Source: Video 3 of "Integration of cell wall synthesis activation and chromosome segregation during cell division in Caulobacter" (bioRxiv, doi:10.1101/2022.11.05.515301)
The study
The authors use time-lapse imaging, genetics, biochemistry and single-molecule tracking to study how FtsW, an enzyme that builds cell wall during division, is regulated.

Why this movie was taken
It is an example of the single-molecule tracking data. The cells have a wild-type background, with Halo-FtsW as the only copy of FtsW. Cells were synchronised and sparsely labelled with the dye Janelia Fluor 646, so that individual FtsW molecules can be seen as spots, and imaged about 60 to 90 min after synchrony. Single grey-scale fluorescence panel (brighter = more dye signal); the cell outline is not separately marked. The focal plane was set at the middle of the cell; analysis was limited to molecules at mid-cell or at visible constrictions. Exposure 500 ms, continuous; the file has about 43 frames, fewer than that rate would give, so rely on the printed clock (0.0 to 35.0 s). Scale bar 500 nm.

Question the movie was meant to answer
Does a single labelled FtsW molecule change position over time and, if so, how?

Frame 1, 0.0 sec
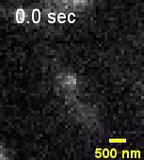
The system is the Caulobacter divisome, the inner-membrane machinery that builds the new wall as the cell pinches in two. FtsW polymerises glycan strands from lipid II, and its partner FtsI crosslinks them. Treadmilling FtsZ filaments organise this machinery at mid-cell, and other proteins, such as FzlA in Caulobacter, help switch synthesis on. In E. coli, FtsW molecules occur in a slow population tied to active synthesis (roughly 8 nm/s) and a faster one that follows FtsZ treadmilling (roughly 30 nm/s), so motion can hint at activity. Here all FtsW carries Halo but few copies carry dye, so one enzyme can be followed. At such speeds it would travel about 0.3 to 1 µm in 35 s.

At the start, labelled FtsW is concentrated in one compact spot a few hundred nanometres across, about the size that diffraction gives a single emitter. A molecule diffusing freely in the membrane would smear over a 500 ms exposure, so this one is probably held in a complex. The fainter haze extending about a micrometre to one side of it may be mobile FtsW or background from the cell body. Without an outline, the frame cannot confirm that the spot is at the constriction, and one image says nothing yet about directed motion.

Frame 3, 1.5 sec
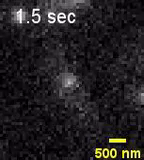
The labelled FtsW stays held in place, as expected for an enzyme docked in the divisome. Over 1.5 s it remains a compact spot, and any shift is about one image pixel (roughly 50 nm), too small to separate from localisation noise. A freely diffusing membrane protein would probably wander a few hundred nanometres in this time, so persistence strengthens the case for binding. It does not show whether FtsW is synthesising: the slow and fast speeds known from E. coli predict only about 12 and 45 nm of travel here.

The fainter haze about a micrometre away lasts through 0.5 s but is weaker by 1.5 s, while the spot keeps its brightness. A wholly constant cell background is therefore less likely; unbound FtsW moving along the membrane or out of focus, or bleaching of its dye, could explain it. Another signal brightens about 2 µm away, too far to be this molecule's next step and probably in a neighbouring cell.

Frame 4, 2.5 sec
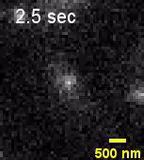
The tracked FtsW is still held in place, so its complex has now lasted 2.5 s. Its bright centre lies within about one image pixel (50 nm) of where it was 1 s earlier. Taken at face value, that would mean a diffusion coefficient below roughly 0.001 µm²/s, whereas free bacterial membrane proteins typically diffuse at 0.01 to 0.1 µm²/s or faster. Docking in the divisome is the likely cause, but this still does not separate a paused enzyme from one moving slowly. Movement around the division ring is also seen only in projection, so FtsW at the cell's side could travel along the viewing axis with little apparent shift.

The faint glow around the spot may be other labelled FtsW or out-of-focus light; it is too weak to count as a second molecule. The separate signal 2 µm away is now broader and brighter, consistent with labelled FtsW moving into view there, but the image edge cuts it off, so its motion cannot be read.

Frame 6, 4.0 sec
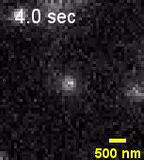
The tracked FtsW stays docked, now for 4 s. Since 2.5 s its centre has shifted by about 60 nm, nearly all after 3.0 s. E. coli speeds would predict about 12 nm of travel for synthesis-linked FtsW and 45 nm for FtsZ-linked FtsW, but the shift runs along the long axis of the surrounding haze, where uneven fading can pull the apparent centre, so it is weak evidence of travel.

The haze itself was a band about 0.6 µm wide and some 2 µm long running through the spot, so it probably traces the cell body and puts the spot well away from the visible ends. It is still present at 3.0 s beside the spot but largely gone by 4.0 s, while the spot stays bright and compact. Mobile labelled FtsW may have diffused away or bleached, leaving the bound molecule more isolated. The labelled FtsW about 2 µm away behaves differently: it dims slightly and moves roughly 110 nm in a direction the tracked spot does not share, which argues against the whole field drifting. Another signal about 2.4 µm off has brightened, probably FtsW in a neighbouring cell.

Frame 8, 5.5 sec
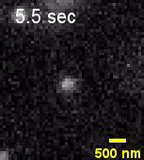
The tracked FtsW remains docked, now for 5.5 s. Its centre is about 45 nm from where it was at 4.0 s, and this small shift runs across the presumed cell body, the direction expected for movement around the division ring. The amount matches the 45 nm that E. coli speeds predict for FtsZ-linked FtsW over 1.5 s, against 12 nm for synthesis-linked FtsW, but one short shift while the haze is still clearing cannot be assigned to either, and a paused enzyme is not excluded.

The labelled FtsW about 2 µm away moves a further 100 nm or so by 5.0 s as it weakens, and is no longer distinguishable from background at 5.5 s. Each frame appears to average about 1.5 s of exposures, so even the abrupt, single-step bleaching of one dye would look like this gradual fade; loss of one molecule by bleaching or movement out of focus fits, and several molecules are not needed. The tracked spot stays bright meanwhile, which argues against a field-wide loss of focus and shows that its own dye has not bleached, so the same molecule can probably still be followed.

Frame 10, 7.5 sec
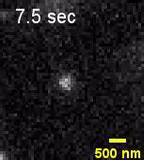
The docked FtsW shifts again, but mostly not in the direction expected for travel around the ring. Its centre moves by about 55 nm at 6.5 s and a further 20 to 25 nm at 7.5 s, about 75 nm in 2 s. The apparent speed, roughly 35 to 40 nm/s, is near what E. coli would predict for FtsZ-linked FtsW (60 nm in 2 s) and above that for synthesis-linked FtsW (16 nm). However, most of the shift lies along the presumed long axis of the cell, as judged from the earlier haze, and only about 30 nm across it. It also undoes the lengthwise shift seen between 3.0 and 5.0 s. Wobble of the complex within the division zone, or localisation error, therefore explains it at least as well as being carried along FtsZ. Continued travel across the cell would favour directed motion; a return would favour jitter.

The spot remains compact and bright, so its dye is intact and there is no sign of release into the membrane. Labelled FtsW about 2.4 µm away dims meanwhile, probably by bleaching or leaving the focal plane, in what is likely another cell.

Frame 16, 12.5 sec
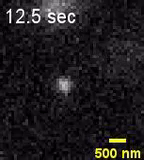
The tracked FtsW pauses and then makes its first clear move across the cell. It wanders by no more than about 45 nm and ends within 20 nm of its 7.5 s place at 10.5 s, then advances by roughly 90 to 95 nm by 12.5 s. A run at the speed suggested at 7.5 s would have covered about 100 nm during the still period, so the earlier shift was noise or, at most, a brief move.

The new displacement is more convincing because it continues through 11.5 and 12.5 s in one direction, and because that direction lies across the presumed cell body, as movement around the division ring should. At about 45 nm/s it exceeds the 16 nm that E. coli speeds predict for synthesis-linked FtsW in 2 s and is nearer the 60 nm for FtsZ-linked FtsW. FtsW may pause and move in bouts, perhaps by changing its association with FtsZ or the synthesis complex, but one bout does not identify the driver. The compact spot argues against release into the membrane.

Labelled FtsW more than 2 µm away brightens and dims repeatedly, so blinking or movement through focus is likelier there than bleaching alone.

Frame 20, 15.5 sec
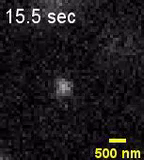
The tracked FtsW pauses, then creeps on within its complex. It holds its place to within about 15 nm from 12.5 to 14.0 s, then its centre moves by roughly 55 nm by 15.5 s, with 15.0 s between. The total is about 70 nm, part of it across the cell in the same sense as the move before 12.5 s and part along its length. Averaged over 3 s it is about 23 nm/s, between the travel E. coli speeds predict for synthesis-linked FtsW (24 nm) and FtsZ-linked FtsW (90 nm), so it identifies neither driver. The pattern fits pausing with short moves, although slow drift of the cell or stage is not excluded.

By 15.5 s the spot is broader and its peak dimmer, but its total light is not reduced. FtsW moving during the roughly 1.5 s that each frame averages would spread the spot in this way, though a small focus change could do the same. It has not released or bleached. Labelled FtsW about 2.3 µm away fades gradually after 13.0 s, probably in another cell through bleaching or movement out of focus.

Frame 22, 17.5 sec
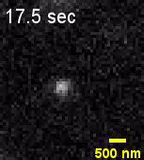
The tracked FtsW is still docked after 17.5 s and keeps edging the same way across the cell. Its centre shifts by roughly 45 nm between 15.5 and 17.5 s, most of it by 16.5 s, after which it slows. Taken alone this is about 22 nm/s, nearer the travel E. coli speeds predict for FtsZ-linked FtsW (60 nm) than for synthesis-linked FtsW (16 nm), but too short to assign. Its weight comes from what preceded it: the small moves since 10.5 s all add up in one direction, to about 190 nm in 7 s, or 27 nm/s. Random jitter would not be expected to accumulate like this, so stop-and-go directed travel is now likelier than a paused enzyme, with slow drift of the cell or stage as the main alternative.

The spot is compact and bright again at 16.5 s and stays distinct at 17.5 s. The broadening at 15.5 s was therefore transient, which weakens the idea that the focus had changed. The molecule has neither visibly released nor bleached. The faint signal about 2 µm away weakens further, adding nothing firm about the tracked enzyme.

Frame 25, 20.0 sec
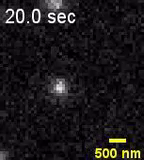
The tracked FtsW stays docked and moves on across the cell after a brief stop. It holds its place from 17.5 to 18.0 s, then its centre shifts by about 40 nm by 19.0 s and about 65 nm by 20.0 s. The average, near 27 nm/s, is close to the travel E. coli speeds predict for FtsZ-linked FtsW (75 nm in 2.5 s) and above that for synthesis-linked FtsW (20 nm). The direction continues the travel since 10.5 s, which supports directed movement with brief stops, but the speed alone cannot identify the driver.

Labelled FtsW about 2.4 µm away, which brightens strongly by 20.0 s, also shifts to the same side. Its shift is far larger, roughly 180 nm, so one common stage drift does not explain both, although its partial view and changing brightness make the comparison weak. Another signal returns about 2.6 µm off; both are probably FtsW in other cells, moving into focus or recovering from a dark dye state. The tracked spot stays compact and bright, so neither release nor bleaching is evident after 20 s.

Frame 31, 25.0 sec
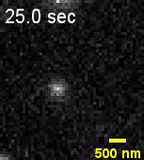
The tracked FtsW continues the move it began after 18.0 s and then stops. It is still at its 20.0 s place at 20.5 s, advances by about 75 nm by 22.5 s, then stays within about 30 nm to 25.0 s. From 18.0 to 22.5 s the run covers about 145 nm at roughly 32 nm/s, close to the E. coli speed for FtsZ-linked FtsW and well above that for synthesis-linked FtsW. The stop makes the 5 s average only about 14 nm/s, so continuous FtsZ-linked travel does not fit unless projection hides part of it. Here that is plausible: FtsW now lies about 430 nm from its start, near the edge of the band of haze that probably traced the cell, where travel around the ring would run along the line of sight. Release from a filament while still held in the complex would also stop it.

Labelled FtsW about 2.4 µm away shifts by roughly 200 nm the opposite way by 22.5 s, which argues against stage drift, although this signal is cut off and may contain several molecules. The tracked spot dims from 22.5 s to roughly half its earlier light at 24.0 s and partly recovers by 25.0 s, staying compact. Dye flicker or a change of focus could cause that; it has neither visibly released nor bleached.

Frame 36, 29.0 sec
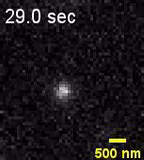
The labelled FtsW turns back. It stays put to 25.5 s, then leaves its stopping place through 26.5, 27.5 and 28.0 s to 29.0 s, reversing its travel across the cell. It covers about 120 nm by 28.0 s and 190 nm by 29.0 s, or roughly 50 nm/s. E. coli speeds would predict about 105 nm in these 3.5 s for FtsZ-linked FtsW and 28 nm for synthesis-linked FtsW, so this move is faster than either, though nearer the first.

The path is oblique: more than half of the displacement lies along the presumed length of the cell and only about 120 nm across it, so it does not simply retrace the outward path or follow a ring. FtsW may have rounded the cell edge, joined an FtsZ filament treadmilling the other way, or made a short diffusive excursion within the division zone; one track cannot decide. The spot regains its brightness by 27.5 s and stays compact, so the same molecule has probably stayed bound.

Movement of the cell or stage remains possible: both neighbouring FtsW signals fade by about 28.0 s, probably through bleaching or leaving focus, so they no longer provide a reliable reference.

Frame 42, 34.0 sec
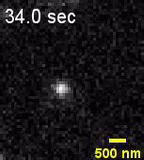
The labelled FtsW gives back part of its last move, then pauses while still docked. By 30.5 s its centre has shifted by roughly 75 to 80 nm, opposite to the run that ended at 29.0 s and almost to where it was at 28.0 s. The last part of that run was therefore a brief excursion, more like a wobble or a short diffusive step than processive travel.

From 30.5 to 33.0 s FtsW holds still to within about 20 nm, its steadiest stretch so far. E. coli speeds predict about 75 nm for FtsZ-linked FtsW and 20 nm for synthesis-linked FtsW in that time, so being carried by FtsZ in the image plane does not fit, while a stationary enzyme or very slow synthesis-linked movement does. By 34.0 s it steps about 35 nm back toward its starting side, which is too little to interpret alone.

The compact, bright spot shows that the molecule has probably stayed bound for 34 s. A faint signal more than 2 µm away returns by 33.0 to 34.0 s, so not all of the labelled FtsW there had bleached, but it is too weak and cut off to exclude stage drift.

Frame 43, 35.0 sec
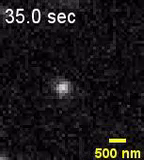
The tracked FtsW is still docked when the recording ends at 35.0 s, and it is moving again. Its centre shifts by roughly 50 nm in the last second, continuing the step before it, for about 85 nm in 2 s since 33.0 s, or 42 nm/s. The direction is mainly across the cell, back toward the side where it started. E. coli speeds predict about 60 nm of travel for FtsZ-linked FtsW and 16 nm for synthesis-linked FtsW in those 2 s, so it is closer to the first, but no later frame can confirm that the move continues. Labelled FtsW about 2.7 µm away, probably in another cell, brightens slightly. That could be dye recovery or focus; slight stage drift would bring it further into view and move both signals the same way.

The spot's peak is a little dimmer but its total light is unchanged and it is compact, so neither release nor bleaching is seen, and 35 s is only a minimum for how long this FtsW stays bound. Overall the molecule does change position: it travels irregularly across the cell to 22.5 s, stops, turns back after 25.5 s, pauses from 30.5 to 33.0 s and moves back further. Intermittent coupling to treadmilling FtsZ is a plausible cause, but one track cannot establish it or show when FtsW is synthesising.

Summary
FtsW makes glycan strands at the division site, FtsI crosslinks them, and treadmilling FtsZ helps distribute the complex around the ring. One labelled FtsW spot, presumably a single molecule, stayed compact from 0.0 to 35.0 s. It was therefore probably held in a membrane complex, most likely the divisome, although no outline confirms this. An early band of haze about 0.6 µm wide probably traced the cell, and the spot's path ran nearly at right angles to it, as movement around a division ring should. FtsW shifted little in the first 10.5 s, then travelled stop-and-go in one direction to 22.5 s, about 320 nm at 26 nm/s. It stopped about 430 nm from its start until 25.5 s, then turned back, first in a fast oblique move to 29.0 s that was partly undone by 30.5 s. After standing still to 33.0 s it moved back again, ending about 150 nm from its 25.0 s place, near its 15.5 s position. FtsW may have switched between pausing and coupling to FtsZ or synthesis, but the movie does not show which. Neighbouring labelled FtsW faded and reappeared, probably through blinking, bleaching or focus.

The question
Yes, with limits on the cause. The FtsW spot changes position by many times the roughly 10 to 15 nm scatter seen while it stands still: compare 4.0, 15.5 and 25.0 s, then the return at 35.0 s. It moves at several speeds: near zero (22.5 to 25.5 s and 30.5 to 33.0 s), about 32 nm/s (18.0 to 22.5 s) and about 50 nm/s (25.5 to 28.0 s). The outward stretch is close to the 25 nm/s average this study gives for wild-type FtsW and to E. coli FtsW coupled to FtsZ (about 30 nm/s; synthesis-linked about 9 nm/s, PMC9525312), but speed in one track does not identify the driver. Neighbouring FtsW signals moved by different amounts and sometimes the opposite way, so a common stage drift is unlikely to explain the whole path; movement of this cell alone, and drift after 28 s when the neighbours had faded, are not excluded. Each frame appears to average about 1.5 s, so quicker steps would be blurred. One projected track cannot show when FtsW is synthesising.

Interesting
FtsW's path reverses after a stop of about 3 s near the presumed cell edge. FtsW may have rounded the edge, which makes steady circling look like a pause and return, or switched to an oppositely moving FtsZ filament. The span, about 450 nm across the cell, is close to a cell width, but the return began obliquely, partly along the cell's length, which simple circling does not predict. Confidence is low to moderate; three-dimensional tracking with fiducial beads and an outline would test it.

FtsW moves in runs separated by pauses. It may switch between idle, FtsZ-coupled and synthesising states. That it pauses and moves is fairly certain; the states are a guess. Segmenting many drift-corrected tracks, with FtsZ GTPase mutants or inhibited lipid II supply, would show which phases depend on each.

FtsW remains bound for at least 35 s while the cell-shaped haze largely disappears by 4.0 to 5.0 s. A stable bound pool may coexist with mobile FtsW. Binding is likely; a mobile pool is uncertain, since bleaching also fits. Fast tracking and bleaching-corrected dwell times would test this.

